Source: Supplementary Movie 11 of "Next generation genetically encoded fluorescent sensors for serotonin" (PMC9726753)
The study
The authors build a family of genetically encoded serotonin sensors (sDarken) from the human 5-HT1A receptor and a circularly permuted GFP, and test them in HEK cells, cultured slices, acute brain slices and living mice.

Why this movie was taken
It is the control (sham) recording, without added serotonin, for a test of the sensor in neurons. CA1 neurons in an organotypic hippocampal slice from a Wistar rat express sDarken, delivered by an AAV under the synapsin promoter. Green is sDarken, which is designed to sit in the plasma membrane; it is bright when unbound and dims when serotonin binds. There is one panel, filmed by continuous two-photon raster scanning (930 nm excitation) at room temperature: 470 frames of 128 × 128 pixels at 7.8 Hz (128 ms per frame), about 1 min in all. The authors measured the membrane of the cell bodies and the surrounding neuropil. No clock or scale bar is visible in the frames supplied.

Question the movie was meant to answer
How does the sDarken signal at cell bodies and in neuropil behave over about a minute of continuous scanning when no serotonin is added?

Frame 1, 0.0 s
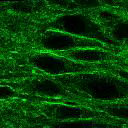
These are CA1 pyramidal neurons, packed side by side in their cell-body layer and embedded in neuropil, a felt of dendrites and axons too fine to resolve individually here. In intact hippocampus, raphe axons release serotonin, which reaches 5-HT1A receptors on these cells; the native receptor signals through Gi/o and opens GIRK potassium channels, quieting the neuron [PMC10144171]. sDarken borrows that receptor's binding site: serotonin shifts its helices, which disturbs the attached circularly permuted GFP and dims it. A slice culture has lost its raphe cell bodies, so ambient serotonin is probably low unless the medium supplies some.

The neurons start with sensor along their surfaces: thin, bright borders outline elongated, roughly parallel somata. The black ovals inside are probably nuclei, which a membrane protein cannot fill; the cytoplasm between nucleus and border is dim rather than black, so some sensor may be held inside. The brightest borders may be places where membranes of two neighbours lie together. Dark bodies with faint edges could be weakly expressing cells or cells cut by the focal plane at a less favourable level. Fine, grainy signal between somata fits sensor carried into neurites.

This brightness is consistent with mostly unbound sensor, but one frame cannot measure occupancy. With no serotonin added, the sham tests whether scanning, bleaching, drift or sensor movement alone could mimic binding.

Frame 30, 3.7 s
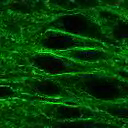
The neurons hold their sensor signal essentially steady over these first few seconds, about 29 scans. The same borders stay brightest along the same somata, the nuclei stay black, and the neuropil shows no lasting, coordinated dimming. Its changing fine texture is largely noise and video compression, not neurites remodelling.

A wave of serotonin should dim exposed membrane on somata and neurites together, and nothing like that appears. That fits little change in serotonin occupancy, though steady brightness cannot tell an empty receptor site from one at constant partial occupancy.

A stable outline does not mean immobile molecules. sDarken probably diffuses sideways in the membrane, as other receptors do, but molecules leaving a patch are replaced by similar ones, so the border looks unchanged. The same exchange may replace some bleached sensor, and any bleaching so far is too slight to see by eye. The somata also keep their positions, so tissue drift is not yet mimicking a response.

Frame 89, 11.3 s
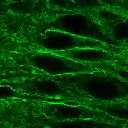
The neurons again show no serotonin-like response, now after about 11 s of scanning. Soma borders and neuropil fluctuate slightly from scan to scan, but neither falls steadily, so bleaching remains too small to see by eye. sDarken probably responds within about a second, so a sustained rise in serotonin large enough to bind much of the sensor should have had time to show. A small or very local release could still hide in the noise.

The neuropil also keeps recognisable structure: a bright cluster beside one soma and short segments nearby flicker but persist in place. They are probably neurite membranes crossing the focal plane, rather than sensor-filled vesicles travelling through it.

Nuclei stay black and the dim cytoplasm around them does not brighten, so there is no visible build-up of sensor inside. Sensor removal from the surface is therefore not noticeably changing the signal, although endocytosis could be slower than this or quench the GFP in acidic compartments.

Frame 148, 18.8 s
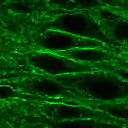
The neurons still show no serotonin-like response by about 19 s. Sensor stays bright along the same soma borders and the nuclei remain black. One short stretch of membrane beside a lower soma looks weaker than at 11.3 s, but it brightens and fades repeatedly in between, so this is not lasting binding. The bright cluster in the neuropil also flickers in place.

The steadiness bears on another possible artefact. Circularly permuted GFPs are often sensitive to pH [PMC6747460], and slice-culture neurons can fire spontaneously, which may shift pH slightly. If such shifts occurred here, they were too small or too local to dim or brighten the membranes together. The movie does not report firing, so it cannot show that the sensor ignores activity. Bleaching is still not evident by eye, though a loss of a few percent would need averaging over the soma membranes and neuropil to detect.

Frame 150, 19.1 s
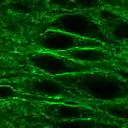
The neurons keep their surface sensor unchanged across this quarter-second, just two scans after the last note. The same soma borders stay bright, the nuclei stay black, and no cell dims together with the neuropil around it. The border around one end of an upper soma looks crisper, and the fine neuropil grain shifts, but differences this small and brief are within scan noise and compression, not evidence of binding or moving membrane.

Little should change this quickly without a stimulus. Membrane receptors in other cells typically diffuse only a few tenths of a micrometre in this time, near the limit of two-photon resolution, and endocytosis usually takes far longer to deplete the surface. The interval is therefore useful mainly as a measure of flicker: a serotonin response would have to exceed it and persist over successive scans, on somata and neurites alike.

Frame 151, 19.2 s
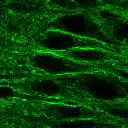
The neurons do not visibly change over this single scan. The same soma borders stay bright, the nuclei stay black, and the cells hold their positions. The neuropil looks grainier, but the texture sharpens across the whole field at once with no matching shift in the borders, which points to video compression rather than neurites moving or sensor redistributing. At about 0.13 s, the step is probably also too short for serotonin binding to develop fully, so this steadiness adds little beyond the longer comparisons.

The sensor's surface pattern does survive the change in grain. Below one of the lower somata, two bright membranes still run side by side with a narrow dark gap between them. They could be the two sides of a thin process, perhaps a proximal dendrite cut lengthwise, or the facing surfaces of neighbouring cells; one optical plane cannot decide. Neither membrane dims lastingly, as local serotonin binding would require.

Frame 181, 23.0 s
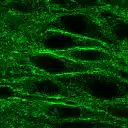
The neurons keep their surface sensor without a lasting loss through 23 s. The strongest soma borders and the paired membranes stay bright, and the neuropil does not dim with the somata, so there is still no sign of a broad rise in serotonin binding.

In one soma in the middle of the layer, the black oval, probably its nucleus, looks darker and sharper at one end, as if it had swollen. The change appears in this last scan, together with a coarser grain across the whole tissue, while the membranes around the cell barely shift. It is therefore better explained by compression redrawing a blurred edge than by water entering the cell.

That matters because laser damage can make neurons swell or bleb, spreading or displacing membrane sensor and changing brightness without serotonin. No sustained swelling or blebbing shows here, so the scanning is not visibly harming these cells, though subtler stress would not be seen.

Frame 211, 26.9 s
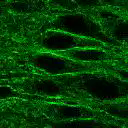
The neurons keep their surface sensor with no sustained, shared dimming of somata and neuropil through 26.9 s, so there is still no sign of a broad rise in serotonin binding. The middle soma's black nuclear profile stays long at one end for nearly 4 s, then shortens abruptly as the grain refreshes. Because it came and went with these refreshes, compression remains likelier than water movement. Compression may also smooth over brief sensor changes between refreshes.

The cytoplasm is where internal sensor could show. In one upper soma, the black nucleus gives way to a dim, tapering region between the bright borders, probably cytoplasm leading into a dendrite. Its faint signal could be sensor in the secretory pathway or out-of-focus membrane. In the companion recording of these same cells given 10 µM serotonin, this region kept about three quarters of its signal while the borders fell to about a quarter, which favours sensor inside the cell, out of serotonin's reach. Measuring the border therefore favours sensor able to respond.

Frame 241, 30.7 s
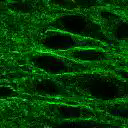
The neurons keep their surface sensor in place through 30.7 s, about half the recording. The main soma borders and neuropil show no progressive, shared loss, so neither serotonin binding nor bleaching is evident by eye. The upper of the paired membranes looks weaker, but it stayed bright until this last grain refresh, so its change cannot yet be called local binding.

Stable brightness in both compartments is informative because they probably replenish sensor differently. A soma offers a broad membrane from which unbleached molecules can diffuse in, whereas thin neurites have smaller local reserves and narrow routes for exchange. Strong bleaching might therefore have depleted neuropil first, and no such split appears.

A bright spot at the blunt end of an upper soma also keeps its position. It could be a small process touching the cell or a fold of its membrane; a vesicle in sustained transport would probably have moved.

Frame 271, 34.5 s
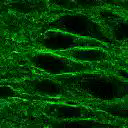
The neurons keep their surface sensor through 34.5 s, again without a serotonin-like response. The upper of the paired membranes, which looked weaker at 30.7 s, still has a bright stretch in the same place, so that weakening did not develop into lasting local binding. The neuropil now looks darker between its bright points, but it held steady until the grain refreshed in this last scan, while the main soma borders stayed bright. Bleaching would more likely build up gradually, and serotonin should dim exposed soma membrane too, so compression is the likelier cause unless the loss persists.

The bright knot between two neighbouring somata also stays put, as expected of membranes held in packed tissue. Room temperature probably helps keep the pattern steady: in other cells, cooling slows endocytosis and vesicle delivery. This control may therefore understate how much sensor turnover would alter the signal at body temperature.

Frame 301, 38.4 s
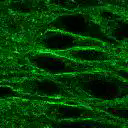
The neurons keep their surface sensor through 38.4 s, and the neuropil's darker look at 34.5 s did not last: its signal filled in again within a second and held. A similar drop, of only about 1% on average, comes in this last scan as the grain refreshes, so it follows the video's rhythm. That argues against bleaching or serotonin binding there. The upper of the paired membranes is also bright again, so its earlier weakening was flicker rather than lasting binding.

Sensor is unevenly visible around each cell: the long flanks of the somata are bright and their blunt ends faint, and this pattern persists. Flanks pressed against neighbours can contribute two membranes, and the ends may slope through the focal plane. Polarised excitation could also favour some membrane orientations if the GFP is held rigidly in the receptor. Faint ends therefore need not mean less sensor or more bound serotonin.

One soma's tapering border ends in a bright bead that stays in place, probably where membranes converge or a process leaves focus.

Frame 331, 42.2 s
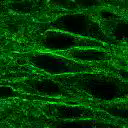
The neurons keep their surface sensor through 42.2 s, with no lasting, shared dimming of somata and neuropil, so there is still no sign of a broad rise in serotonin binding. The main soma borders, both paired membranes and the bead where one soma tapers all persist. The middle soma's black nuclear profile looks about 6% larger, but only in this last scan as the grain refreshes, while its tip and the cell's borders stay put; that recurrence with a refresh further weakens swelling as an explanation.

The neuropil again shows darker gaps between bright points, also without a preceding decline. Some gaps may be real tissue without sensor: the synapsin promoter favours neurons, so astrocyte processes and untransduced neurites should contribute little signal. Each patch of neuropil probably pools membrane from many sensor-bearing neurites, so averaging it could reveal a shared response but would dilute serotonin binding confined to one neurite.

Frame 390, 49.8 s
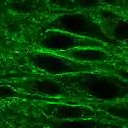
The neurons keep their surface sensor through 49.8 s, with no lasting, shared loss from somata and neuropil, so the sham still shows no sign of broad serotonin binding or visible bleaching. The middle soma's slightly larger nuclear profile and the neuropil's dark gaps at 42.2 s were both gone by about 43.5 s, so neither was sustained swelling or dimming.

The bead where one soma tapers looks fainter now, but it has brightened and faded along the way while the flanks beside it stayed bright. A small shift in focus could also weaken such a narrow structure, yet the soma profiles and the gap between the paired membranes hold their shape, arguing against substantial drift in depth.

The sensor itself may favour this stability. In related sensors, the bulky GFP inserted into the third intracellular loop hinders coupling to G proteins and arrestin [PMC6747460], and arrestin often drives internalisation; if sDarken is similar, it would tend to stay at the surface.

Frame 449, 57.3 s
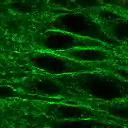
The neurons keep their surface sensor to 57.3 s, almost the end of the sham, with no shared dimming of somata and neuropil. The strong soma borders and paired membranes stay bright. The neuropil cluster beside the middle soma looks softer only in this last scan, after holding its place and brightness within flicker, so it gives no evidence of lasting local binding.

The soma just below that cluster has had a faint border throughout. Because the faintness is constant, it probably reflects weak expression or a sloping membrane rather than serotonin arriving during the recording.

For a sensor that reports by dimming, this baseline matters: a clear, shared drop after added serotonin would be hard to blame on scanning alone. The sham by itself cannot show that the sensor is able to respond, but the companion recording of these same cells does: with 10 µM serotonin, soma borders and neuropil fell together to about a quarter of their brightness within a few seconds. So large a fall also suggests that the surface sensor was mostly unbound beforehand. A 5-HT1A antagonist that displaces serotonin without itself dimming the sensor could test how much was already occupied.

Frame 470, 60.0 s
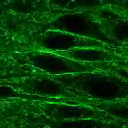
The neurons end the minute with sensor still along their surfaces. The main soma borders and paired membranes remain bright, the nuclei black, and the neuropil shows no marked decline with them. The cluster beside the middle soma sharpened again within about half a second of its softer look at 57.3 s, which fits flicker rather than local serotonin binding. The spot at the blunt end of the upper soma also remains in place.

Two-photon excitation probably helps preserve the signal: it excites sensor mainly near the focal plane, so membrane above and below is largely spared and can supply unbleached molecules by diffusion. Any bleaching within the plane would then be partly masked.

The sham therefore shows flicker around a nearly steady baseline in both compartments. Averaged from about 4 s to the end, soma borders and neuropil each lose only about 1 to 2%, small enough for slight bleaching or the tissue's slow drift of less than half a pixel to explain. The fall with 10 µM serotonin in these same cells is tens of times larger. One minute still cannot exclude slower changes in receptor trafficking or ambient serotonin.

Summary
CA1 neurons carry sDarken on somata and neurites. Serotonin binding to its 5-HT1A-derived receptor part would dim the attached GFP, so dimming shared by exposed membranes would suggest more binding. In this sham, the neurons showed no such response. At 0.0 s, sensor outlined closely packed somata, nuclei were black, cytoplasm was dim and signal filled the neuropil. The same borders, including the paired membranes beneath a lower soma, remained bright at 19.1, 26.9, 42.2 and 60.0 s. Neuropil texture varied, with darker gaps around 34.5 and 42.2 s that soon filled in; such dips recur with the video's compression refresh about every 3.8 s. The middle soma's nuclear profile looked longer from about 23.0 s and slightly larger at 42.2 s, also in step with refreshes, and reverted each time, so sustained swelling is unlikely. The somata drifted by less than half a pixel. Steady borders probably combine low bleaching with slow net trafficking, while sensor molecules may still diffuse and exchange within the membrane.

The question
Without added serotonin, sDarken stayed nearly steady for a minute at soma membranes and in neuropil, with flicker but no marked shared dimming. From about 4 s to the end, each compartment lost only about 1 to 2%, which slight bleaching or drift could explain. The 34.5 to 38.4 s comparison shows neuropil recovering from an apparent dip. In the companion recording of the same cells, 10 µM serotonin cut borders and neuropil together to about a quarter within a few seconds, so the sensor could respond and was probably mostly unbound. The movie answers the question well for large effects; differences of a percent or so between compartments need uncompressed data.

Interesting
First, long soma flanks stayed brighter than blunt ends. Apposed neighbouring membranes, membrane tilt or polarised excitation could explain this; I am confident of the pattern, unsure of the cause. A z-stack with a membrane dye, plus rotating the laser polarisation, would separate these.

Second, one upper soma has faint signal in its tapering cytoplasm beside a black, probably nuclear, oval. In the serotonin companion this region kept about three quarters of its signal while the borders lost most of theirs, and similar rings remained around other nuclei. That favours sensor inside the cell, perhaps in the secretory pathway, over out-of-focus surface membrane; I am fairly confident. An ER marker and a membrane-impermeant acidic buffer, which should quench surface GFP first, would test it.

Third, neighbouring somata differ persistently in border brightness. Expression or focal level probably explains this better than bound serotonin, because a faintly bordered soma also lost about 60% of its border signal in the companion, though neuropil beside it may contribute. A co-expressed red membrane protein would normalise for expression and focus. I am confident of the difference, only moderately of its cause.

